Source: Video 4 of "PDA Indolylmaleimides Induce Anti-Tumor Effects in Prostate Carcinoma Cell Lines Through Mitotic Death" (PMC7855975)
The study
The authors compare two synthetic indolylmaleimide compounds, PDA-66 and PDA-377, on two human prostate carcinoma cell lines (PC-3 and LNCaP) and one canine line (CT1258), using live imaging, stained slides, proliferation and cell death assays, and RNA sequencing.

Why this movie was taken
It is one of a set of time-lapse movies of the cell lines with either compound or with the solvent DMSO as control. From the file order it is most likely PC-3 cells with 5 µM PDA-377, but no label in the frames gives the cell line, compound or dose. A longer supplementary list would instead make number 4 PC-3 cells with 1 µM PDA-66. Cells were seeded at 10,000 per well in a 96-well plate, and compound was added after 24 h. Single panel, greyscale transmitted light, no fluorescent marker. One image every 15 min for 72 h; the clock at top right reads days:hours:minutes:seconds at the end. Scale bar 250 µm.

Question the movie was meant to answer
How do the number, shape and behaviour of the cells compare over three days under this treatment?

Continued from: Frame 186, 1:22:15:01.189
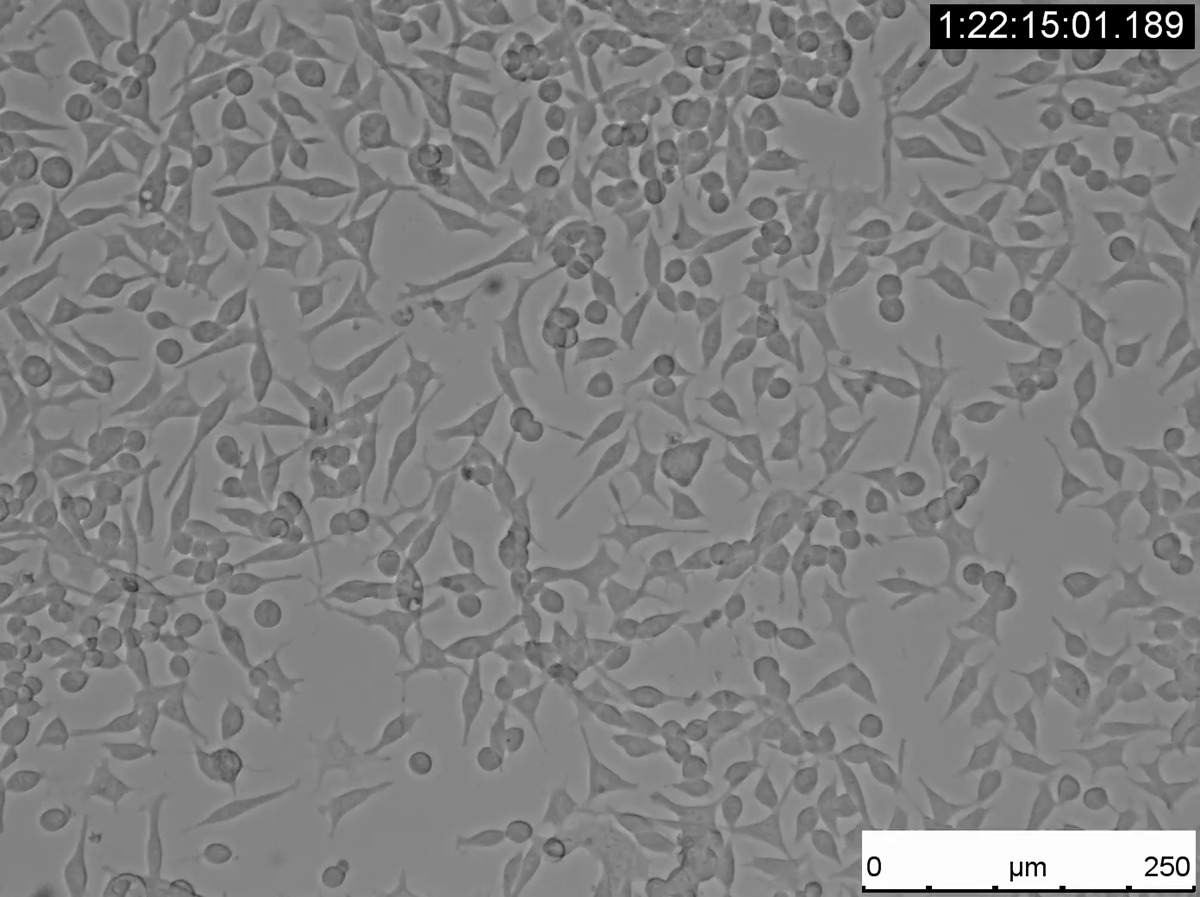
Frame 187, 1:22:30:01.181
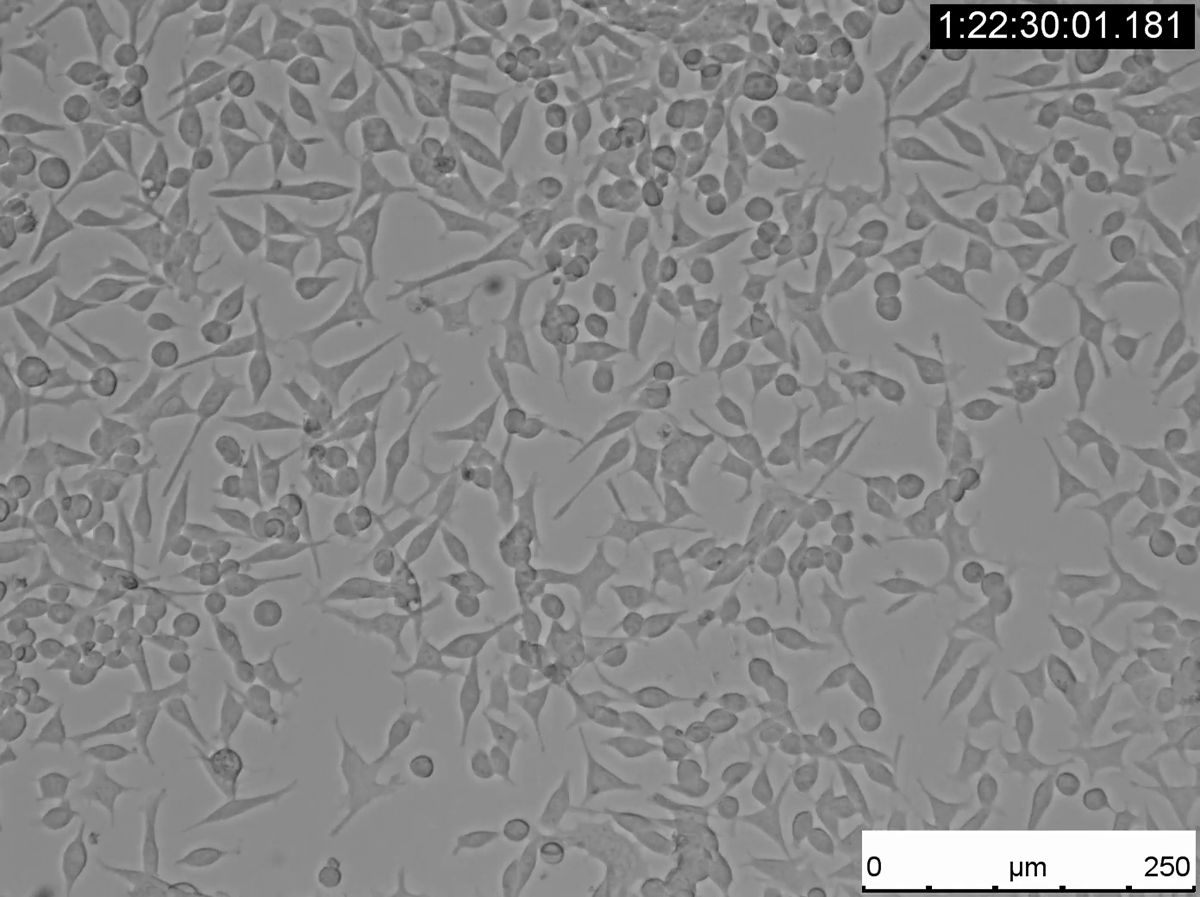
The cells are remodelling adhesions and shape, with no clear change in number, as expected over 15 min. The giant cell right of centre flattens further as one broad, granular body without a visible dividing boundary. This strengthens the reading that its cleavage was abandoned for good. Its adhesion machinery evidently still works, although nuclear number cannot be read here.

Other cells lose spread area quickly. At the open gap upper right, a very thin, barely visible cell draws together into a thicker star with several arms. A branched cell below it pulls in its long trailing tail, leaving a short tapered body. Actomyosin contraction after adhesion release probably drives both.

A few rounded cells do the reverse. In a round pair near the centre, one partner elongates while the other stays round, which fits staggered respreading after division. The large round cell near the upper left edge remains undivided about two hours after rounding for the second time, so weak attachment and mitotic delay both stay open. Normal turnover could explain most of this, so it says little about the treatment.

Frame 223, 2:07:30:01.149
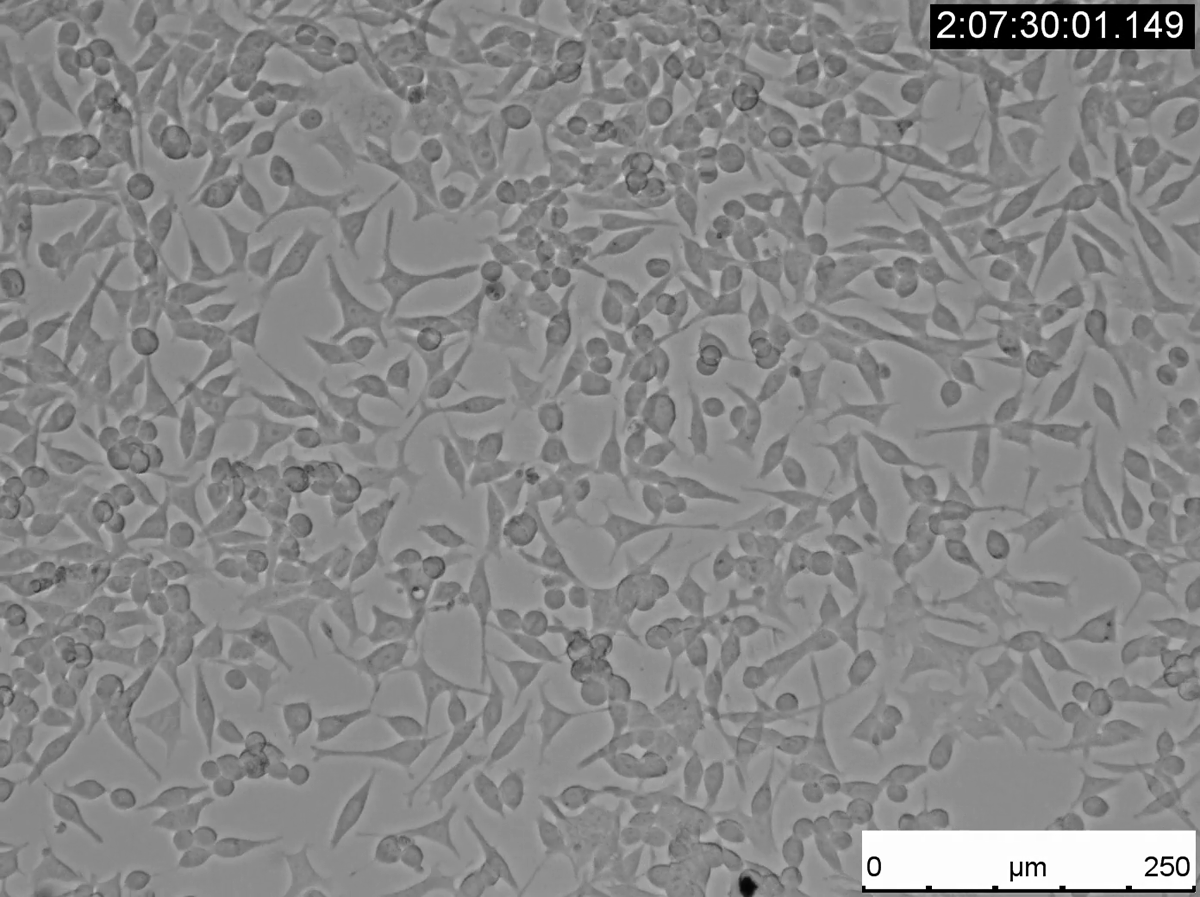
The population keeps growing and the gaps narrow further, so most cells still divide and hold on, and a cell I suspected of arrest now divides. The large round cell near the upper left edge gives way to two smaller round cells at 2 d 3 h 15 min, about seven hours after it last rounded. It either met a slow checkpoint or lay loosely attached before entering mitosis. A branched cell touching it rounds at 3 h and is probably two by 3 h 45 min, so the same spot also supports a fast division.

At left, a lone round cell becomes a round pair between 2 d 0 h 45 min and 1 h, completing cytokinesis. Crowding then mixes the daughters with neighbours, so their respreading cannot be followed.

A second large cell near the upper left edge stays round from about 2 h onward, compatible with delay or weak adhesion. The giant cell right of centre draws into a compact oval without visible division, consistent with lasting polyploidy.

Round cells also gather into a chain at centre-left, probably because cell-cell contact outlasts substrate grip. At lower left, several surround a dark, granular, probably dying cell. Without a matched control, drug causation remains unproven.

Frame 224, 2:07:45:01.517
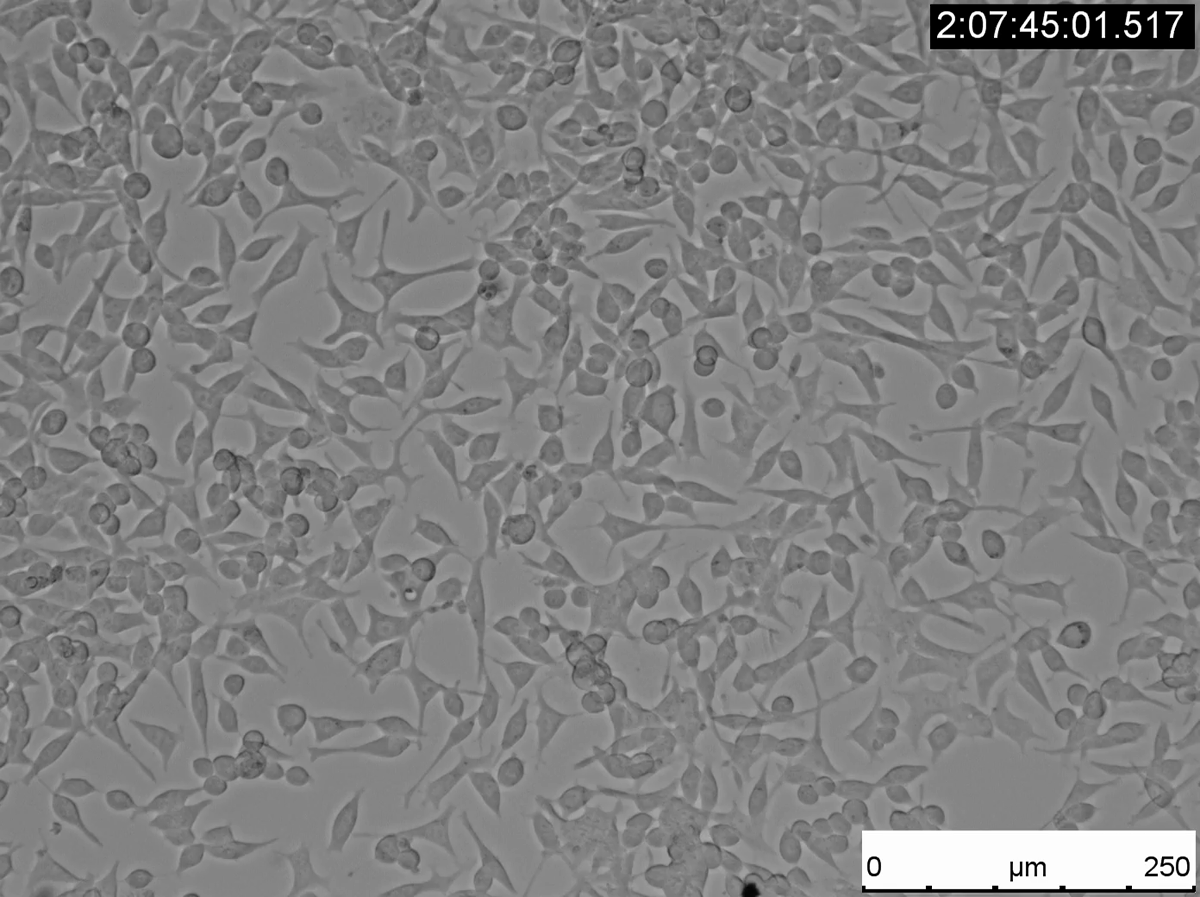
The cells are still exchanging a spread for a rounded state within 15 min, so the adhesion and cortical machinery driving mitotic rounding remains active. At left, a triangular cell beneath a round one draws in and becomes a second round cell with a short tail. The pair looks like daughters, but neither is clearly smaller than the original round cell, so recruitment of the neighbour fits better than division. A nearby oval cell also rounds.

At right, an angular cell holding dark granules contracts into a smooth, rounded body. Mitotic entry is possible, but the granules could be engulfed debris or early injury, and its fate must decide.

In the centre-left chain, a large round cell appears replaced by two smaller ones, perhaps by cytokinesis, though overlapping cells may simply have shifted. The second large round cell near the upper left edge shows no daughters, so delay or weak adhesion remains possible there. The giant cell right of centre looks broader again without visible daughters. None of this establishes a drug effect.

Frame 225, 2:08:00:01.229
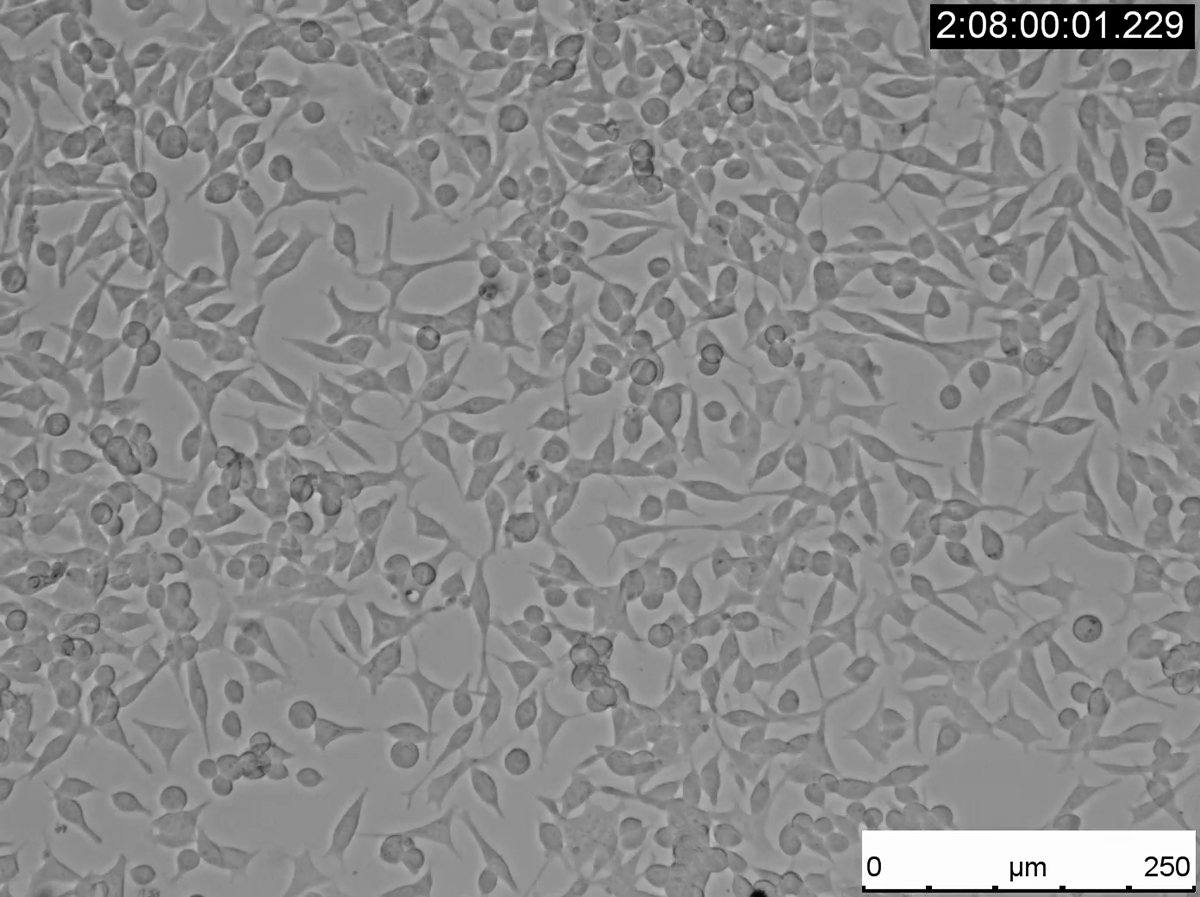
Several cells are letting go of the substrate and rounding up while others finish division, so the mitotic machinery still works two and a third days in. At lower left, a spindle-shaped cell draws in both ends and becomes a smooth ball within 15 min, and an oval cell nearby also rounds. Adhesion disassembly followed by cortical actomyosin contraction, as in mitotic entry, explains this best, although their division has yet to be seen.

The granular cell at right has finished rounding. Its outline is smooth and unblebbed, which favours mitotic entry over apoptosis, but the dark granules inside keep engulfed debris or injury possible. Near the upper right edge, two small stacked cells replace one round cell, as cytokinesis predicts.

The second large round cell near the upper left edge shows no daughters yet. The giant cell right of centre tapers without visible daughters, consistent with persistent polyploidy. A mixture of successful and delayed divisions still cannot separate treatment from background.

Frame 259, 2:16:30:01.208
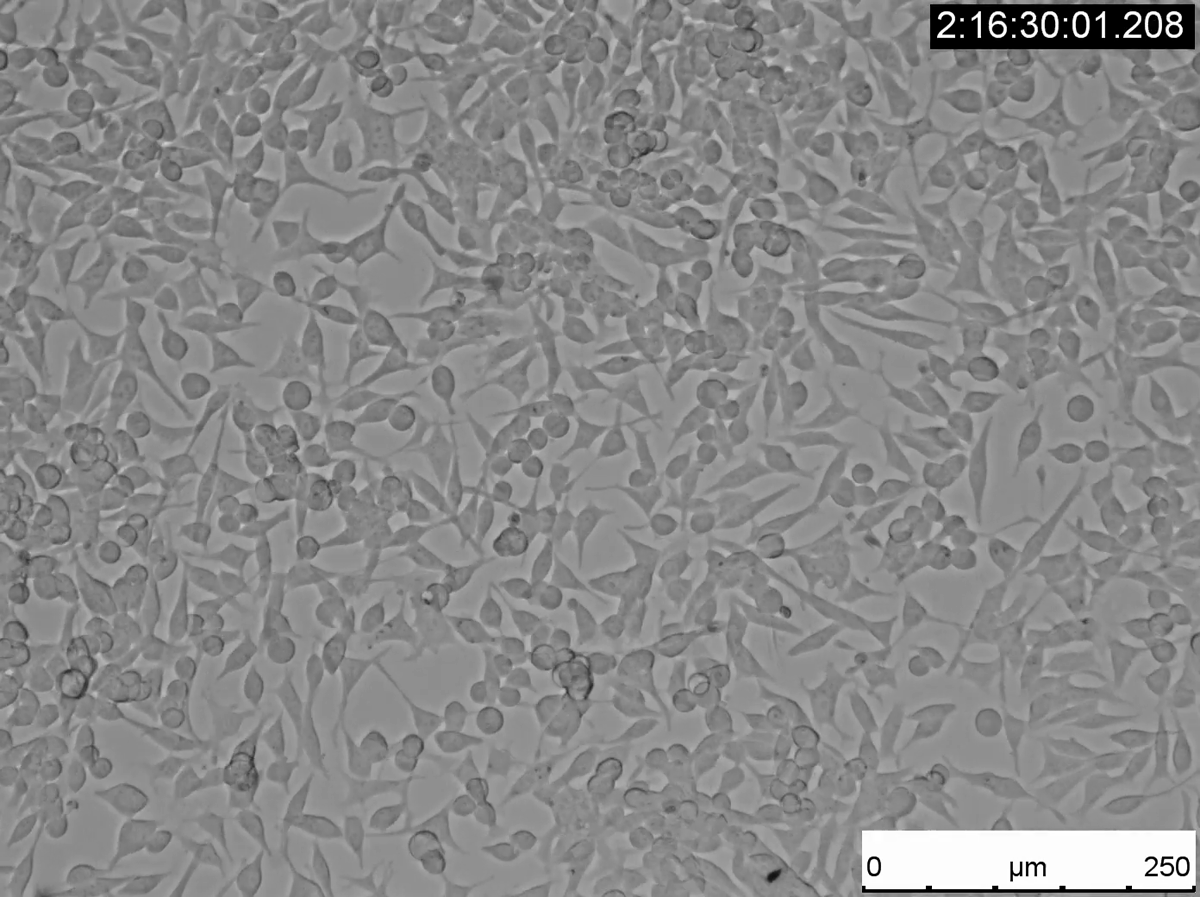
The population keeps expanding over these 8.5 h, crowding into overlapping sheets, and the cells seen rounding at 2 d 8 h turn out to have been entering mitosis. The granular cell at right splits into two equal round cells at 8 h 45 min, an hour after rounding, and dark granules pass into the daughters. The granules therefore marked cargo, perhaps engulfed debris, rather than fatal injury. The spindle-shaped cell at lower left that balled up probably divides by 8 h 45 min too. At left, the upper of the two neighbouring round cells shows a bar across its middle at 8 h 15 min and has split by 8 h 30 min.

Left of centre, two lone round cells at 13 h 45 min give way to clustered small round cells by 15 h. The likely daughters remain mostly round 90 min later, probably because crowding limits free substrate.

A large, rough-edged round cell just below them stays undivided throughout, shows an internal ring at 12 h 15 min, and ends against a small dark body. Engulfed material or a vacuole fits this better than simple mitotic arrest. At lower left, a dark, compact clump replaces the round cells around the dying one by 10 h 45 min. Failure stays local within continued growth.

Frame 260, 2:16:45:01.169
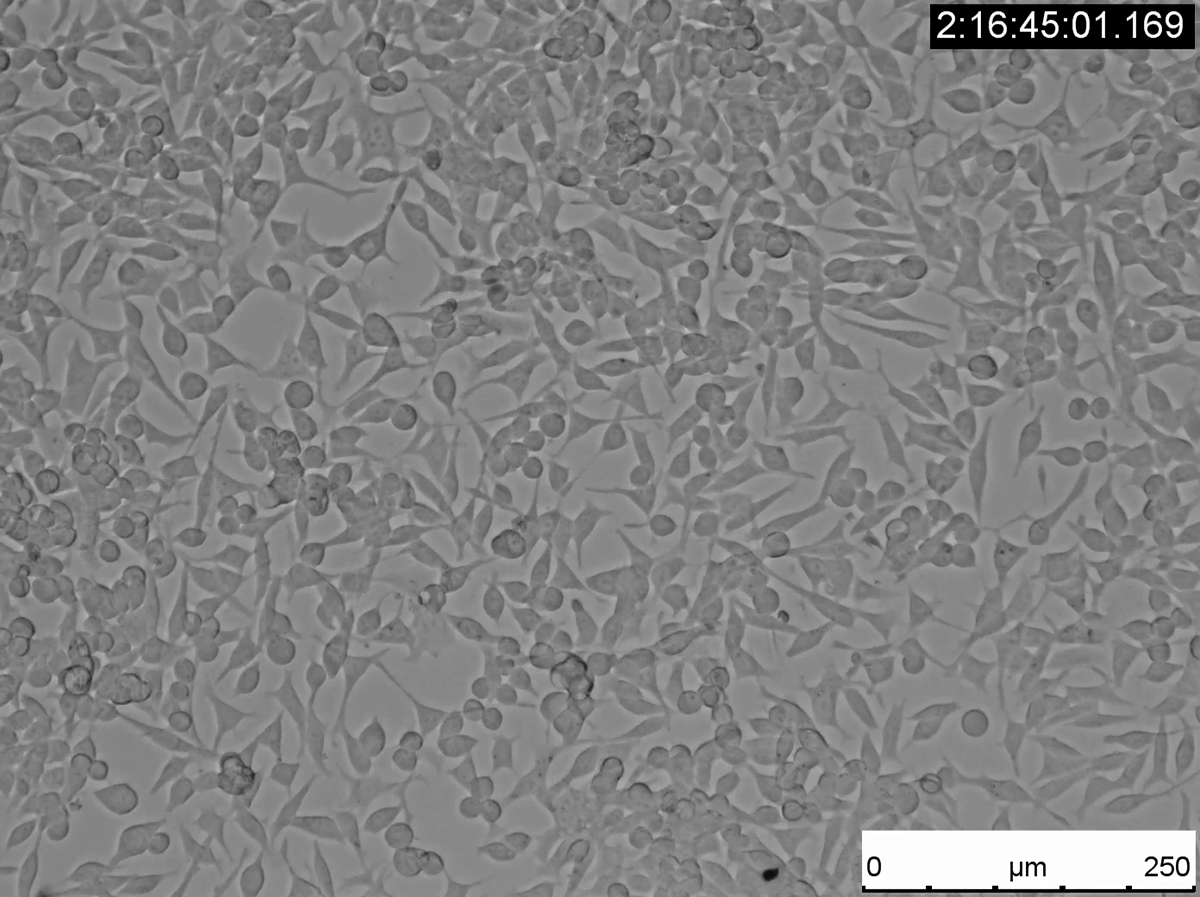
At least one cell completes cytokinesis here, so spindle assembly, anaphase and actomyosin ring contraction still work almost 65 h in. At the right, a lone, smooth round cell in open space becomes two touching round cells within 15 min. Each is roughly three-quarters of its diameter, or nearly half its volume, as expected for equal daughters. With no neighbour close enough to have moved in easily, this is among the clearest divisions so far.

Just below, a long spindle-shaped cell draws its body into a rounder form that keeps a thin tail, probably by releasing adhesions and contracting its cortex. Whether it is entering mitosis is still open. The branched cell beside the upper-left gap also pulls in.

The lone round cell at lower right is still undivided, but it was not round at 16 h 15 min, so it is at most half an hour into rounding and within the normal time for mitosis. The large ringed, granular cell left of centre, by contrast, has stayed round and undivided for hours, and the compact dark clumps do not disperse. Successful division beside these few failures argues against complete mitotic block, but not against a partial treatment effect.

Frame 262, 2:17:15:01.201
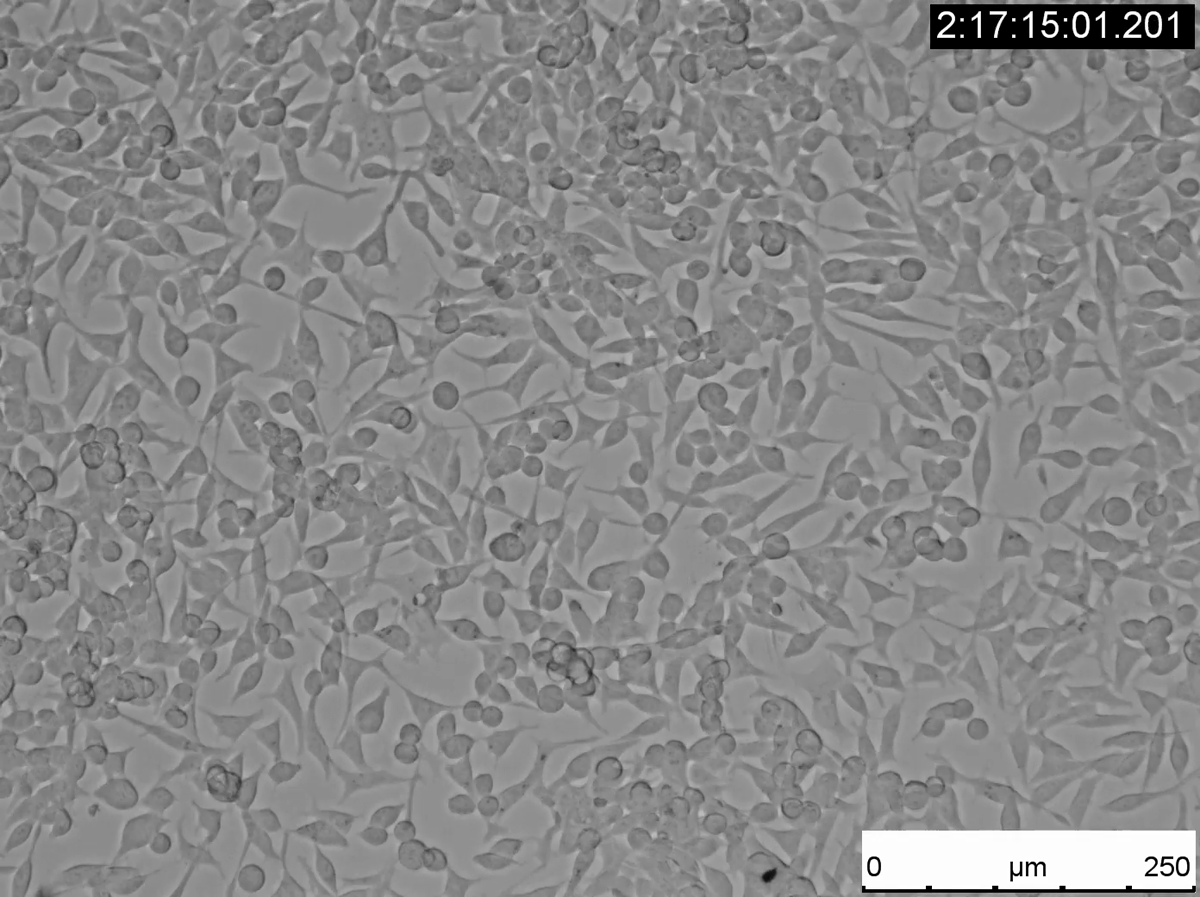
Cells are still completing division. The lone round cell at lower right, which had rounded by 16 h 30 min, gives way to smaller round cells by 17 h, so its mitosis took about half an hour, although a tapered neighbour beside them blurs the count. Left of centre, another round cell becomes two smaller touching ones by 17 h, clear support for cytokinesis. Nearby, a teardrop-shaped cell turns oval and then spherical over 30 min, as adhesion loss and cortical contraction would predict at mitotic entry.

The daughters of the clear division at right are already angular and tapered about 30 min later, so slow respreading is not general. Open substrate probably helps them rebuild adhesions quickly, while crowding may hold others round.

The dark clump at lower centre resolves into several smooth, round profiles about the size of daughter cells. They are probably shuffling, poorly attached cells, though large blebs of dying ones remain possible. The large granular cell above it stays undivided, so failure still looks confined to individual cells.

